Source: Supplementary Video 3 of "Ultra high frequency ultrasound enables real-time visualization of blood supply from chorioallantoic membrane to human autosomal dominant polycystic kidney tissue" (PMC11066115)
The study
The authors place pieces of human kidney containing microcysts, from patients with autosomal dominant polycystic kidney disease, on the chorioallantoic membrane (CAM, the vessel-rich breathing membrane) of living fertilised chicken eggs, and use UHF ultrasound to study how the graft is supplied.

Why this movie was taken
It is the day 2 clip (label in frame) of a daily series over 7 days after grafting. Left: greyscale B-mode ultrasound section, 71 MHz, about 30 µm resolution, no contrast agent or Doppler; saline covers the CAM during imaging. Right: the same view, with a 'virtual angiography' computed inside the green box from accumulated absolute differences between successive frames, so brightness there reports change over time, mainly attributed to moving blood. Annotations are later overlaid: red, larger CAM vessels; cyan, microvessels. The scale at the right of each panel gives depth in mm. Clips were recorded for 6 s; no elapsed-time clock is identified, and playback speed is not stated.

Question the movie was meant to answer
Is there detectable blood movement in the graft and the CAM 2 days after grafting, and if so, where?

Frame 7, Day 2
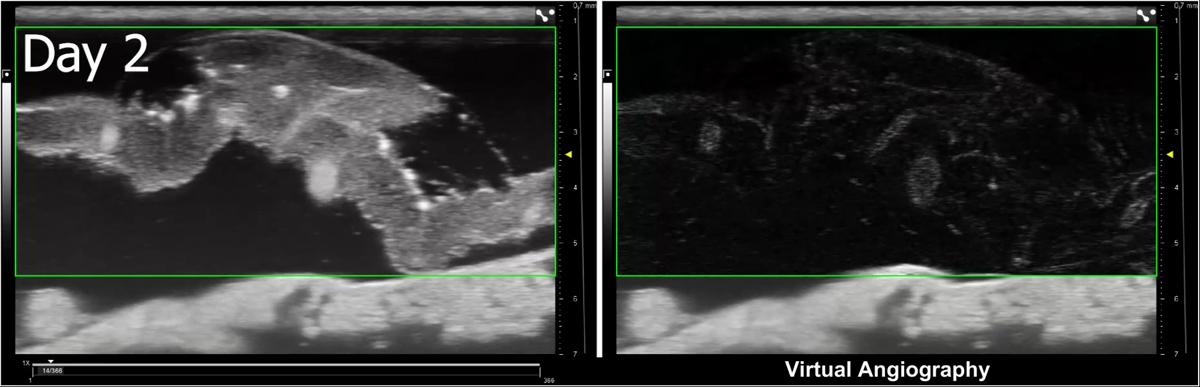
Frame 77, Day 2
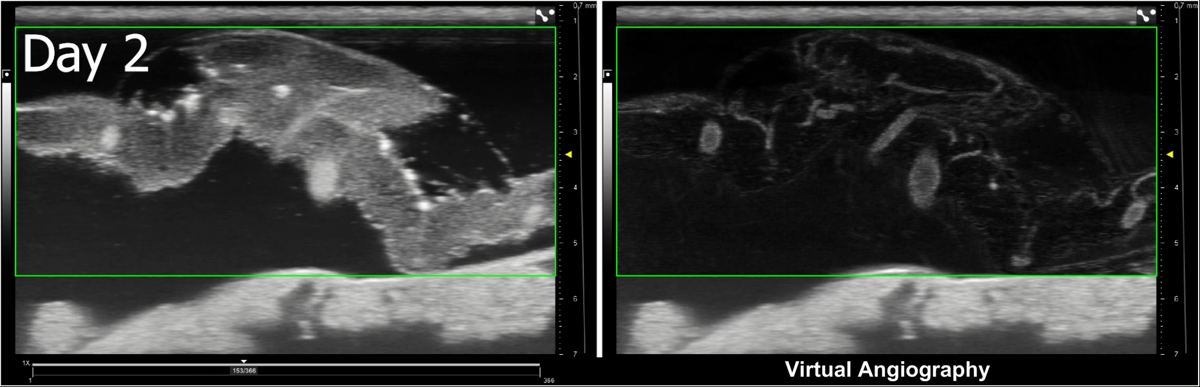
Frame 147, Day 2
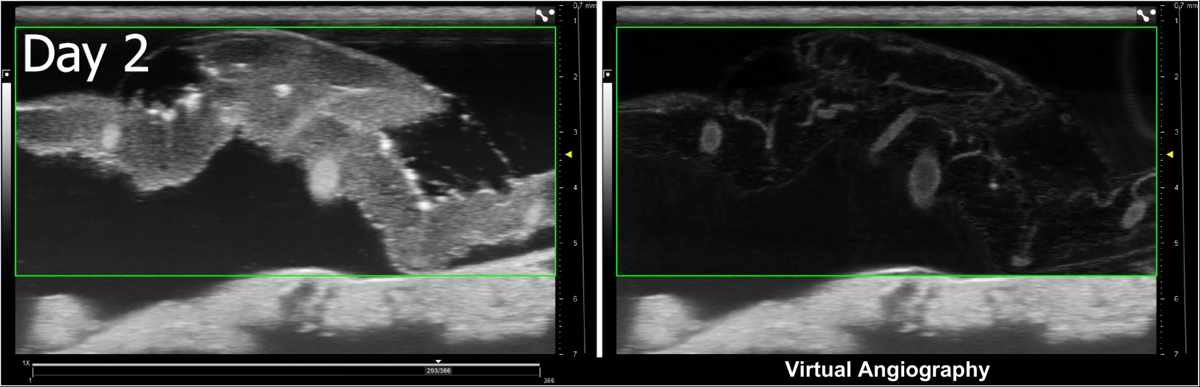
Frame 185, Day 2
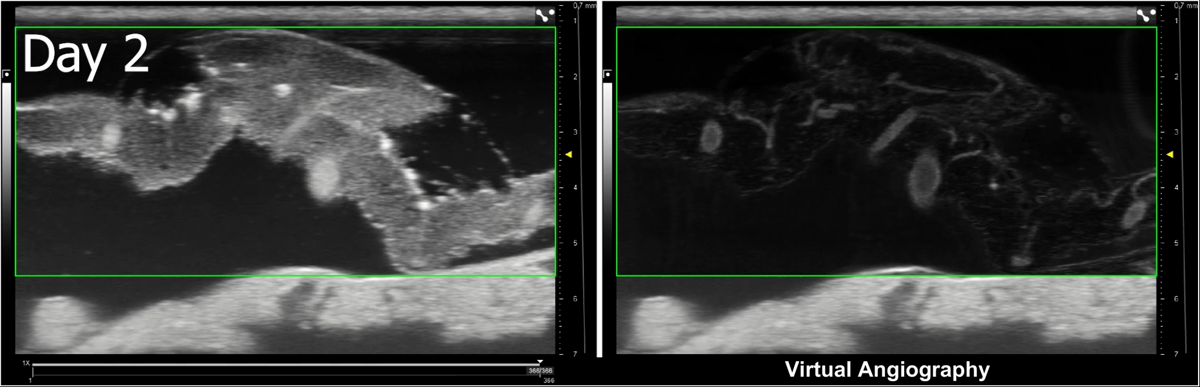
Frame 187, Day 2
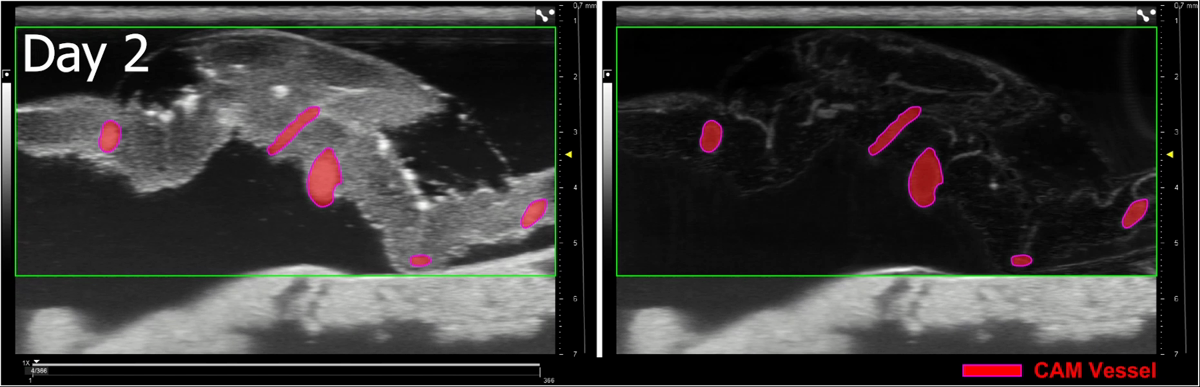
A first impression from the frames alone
A flow-like path lies inside the probable graft only two days after grafting, with fastest speckle renewal at its bend. Seen: the long line and bend emerge within the first tens of frames and then stay fixed. The earlier notes found that the line's speckle is renewed, fastest at the bend, while equally bright static interfaces keep theirs. Established: complete ingrowth of new vessels usually takes days, whereas joining of existing graft vessels to host vessels can be quicker. Inference: chick red cells may already be moving through a retained kidney vessel. Fast renewal at the bend could mean a narrower, faster segment, or a vessel crossing the plane there, since cells crossing the plane replace speckle fastest. Motion at the neighbouring bright interface, or overgrown CAM mistaken for graft, remain alternatives.

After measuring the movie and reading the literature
Blood-like flow rims a two-day-old kidney graft
Two days after human kidney tissue was placed on a chick egg membrane, ultrasound speckle along a thin curved path changes as it does in flowing blood, but the path, already drawn by the authors as a microvessel, may lie at the graft's border rather than inside it.

What the movie cannot show comes first. No tracer, second plane or tissue section of this egg is available, so whether the vessel is human or chick, and whether it lies in graft or membrane, is untested. Flow direction could not be followed, and the same test failed in a known vessel of the chorioallantoic membrane, or CAM. A heartbeat link was not shown.

What is seen is a thin path along the underside of the dome, turning up round its tapered end. In this single day 2 recording, 115 of 137 positions along it renew their speckle faster than 95% of ordinary graft body. Most of the 22 failures lie where the path touches a bright, static interface. Rigid shaking predicts about a tenth of the change seen, and the interface itself keeps its pattern while a known CAM vessel does not (0.95 against 0.21). The three replays are one recording.

Moving blood is the best inference. Its being inside the graft is not established. The path edges a dark lens in which 0 of 990 pixels renew fast. The paper's Fig. 5, from a different sample at 12 h, shows a lens of human tissue lined by chick endothelium along the membrane border, with a little chick signal just inside. A border vessel of chick origin is therefore at least as likely as a retained kidney vessel, although Figs 7 and 8 show that joined and blood-filled human vessels do occur at 12 h.

The bend renews faster than the rest of the line in 8 or 9 of 10 time blocks, but the rim beyond it is as fast or faster. Speckle here is about three times wider sideways than in depth, so flow running in depth may look faster at equal speed (theory). Another vertical microvessel matches the bend. Against this account, the orientation trend is weak on days 1 and 2 and missing on day 3.

Of four other movies opened, one (day 3) shows similar paths in raised tissue; two (12 h and day 1) do not; one (day 7) moved too much.

The paper already draws this loop as microvessels inside cystic tissue and argues for joined vessels by 12 h; its earlier study found chick cells in human vessels after about a week. What is left is a modest rate difference, confounded by imaging geometry. Interest is low.

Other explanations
Placement and origin (sum about 100%, all inferred): chick CAM vessel at the graft border or in a fold round it, 50% (Fig. 5A resemblance; large CAM vessel directly beneath; against: the authors call the region cystic tissue). Retained human vessel carrying chick red cells, 20% (seen at 12 h in other samples, Figs 7 and 8; nothing here identifies human endothelium). Chick vessel grown into graft tissue, 20% (Fig. 5B shows chick CD31 just inside human tissue). Other or not blood, 10%.
Motion at the bright interface as cause of the whole path: under 10%; it contaminates 25 of 137 positions (lag-1 0.76 there) but not the blob, distal line, bend or rim.
Truly faster or narrower flow at the bend: 15-20%; 8-9 of 10 blocks agree that the bend renews faster, but the rim does too and direction is confounded.
Flow crossing the plane at the bend: about 30% (part of the 75%); untestable in one plane.
Compression or accumulation artefact: under 5%.

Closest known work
Nearest: PMC11066115 (source, opened): same clip, same path drawn, same flow reading. Left as new: only the renewal measurement along the path and the modest bend/rim difference.
PMC9330914 (passages opened): same graft model; nucleated chick erythrocytes in human CD31-positive vessels after about a week; differs in time and in having no UHF ultrasound.
PMC2742389 (passages opened): blood flow in a human skin autograft at day 4, read as inosculation; cites bed-graft anastomoses by 22 h in dogs; differs in tissue, host and optics.
PMC7509671 (passages opened): ultrasound decorrelation depends on speed, axis-specific point spread and velocity gradient; brain, complex field data.
Kunzi-Rapp et al. (not opened; cited): human skin on CAM, anastomoses at 2-3 days.

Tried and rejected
Flow direction by lagged cross-correlation: none found, nor in the known CAM vessel. Heartbeat link: tissue displacement peaks near 3.4 Hz (assuming 6 s per pass) and the bend has a weak peak there, but bend and CAM vessel correlate only 0.23, and bend and ordinary graft body 0.17. Speed from decorrelation: not calculated, since gain, log compression and elevational flow are unknown. General direction rule (vertical against horizontal ridges): day 2 0.20 against 0.25, day 1 0.20 against 0.23, day 3 0.24 against 0.22; against a universal rule. Corrected from my first draft: the day 1 CAM value of 0.09 was the mean of the 60 lowest pixels, a biased pick, now replaced by pixel counts; and the low tail in the lens box was overlap with the vessel near the bend.

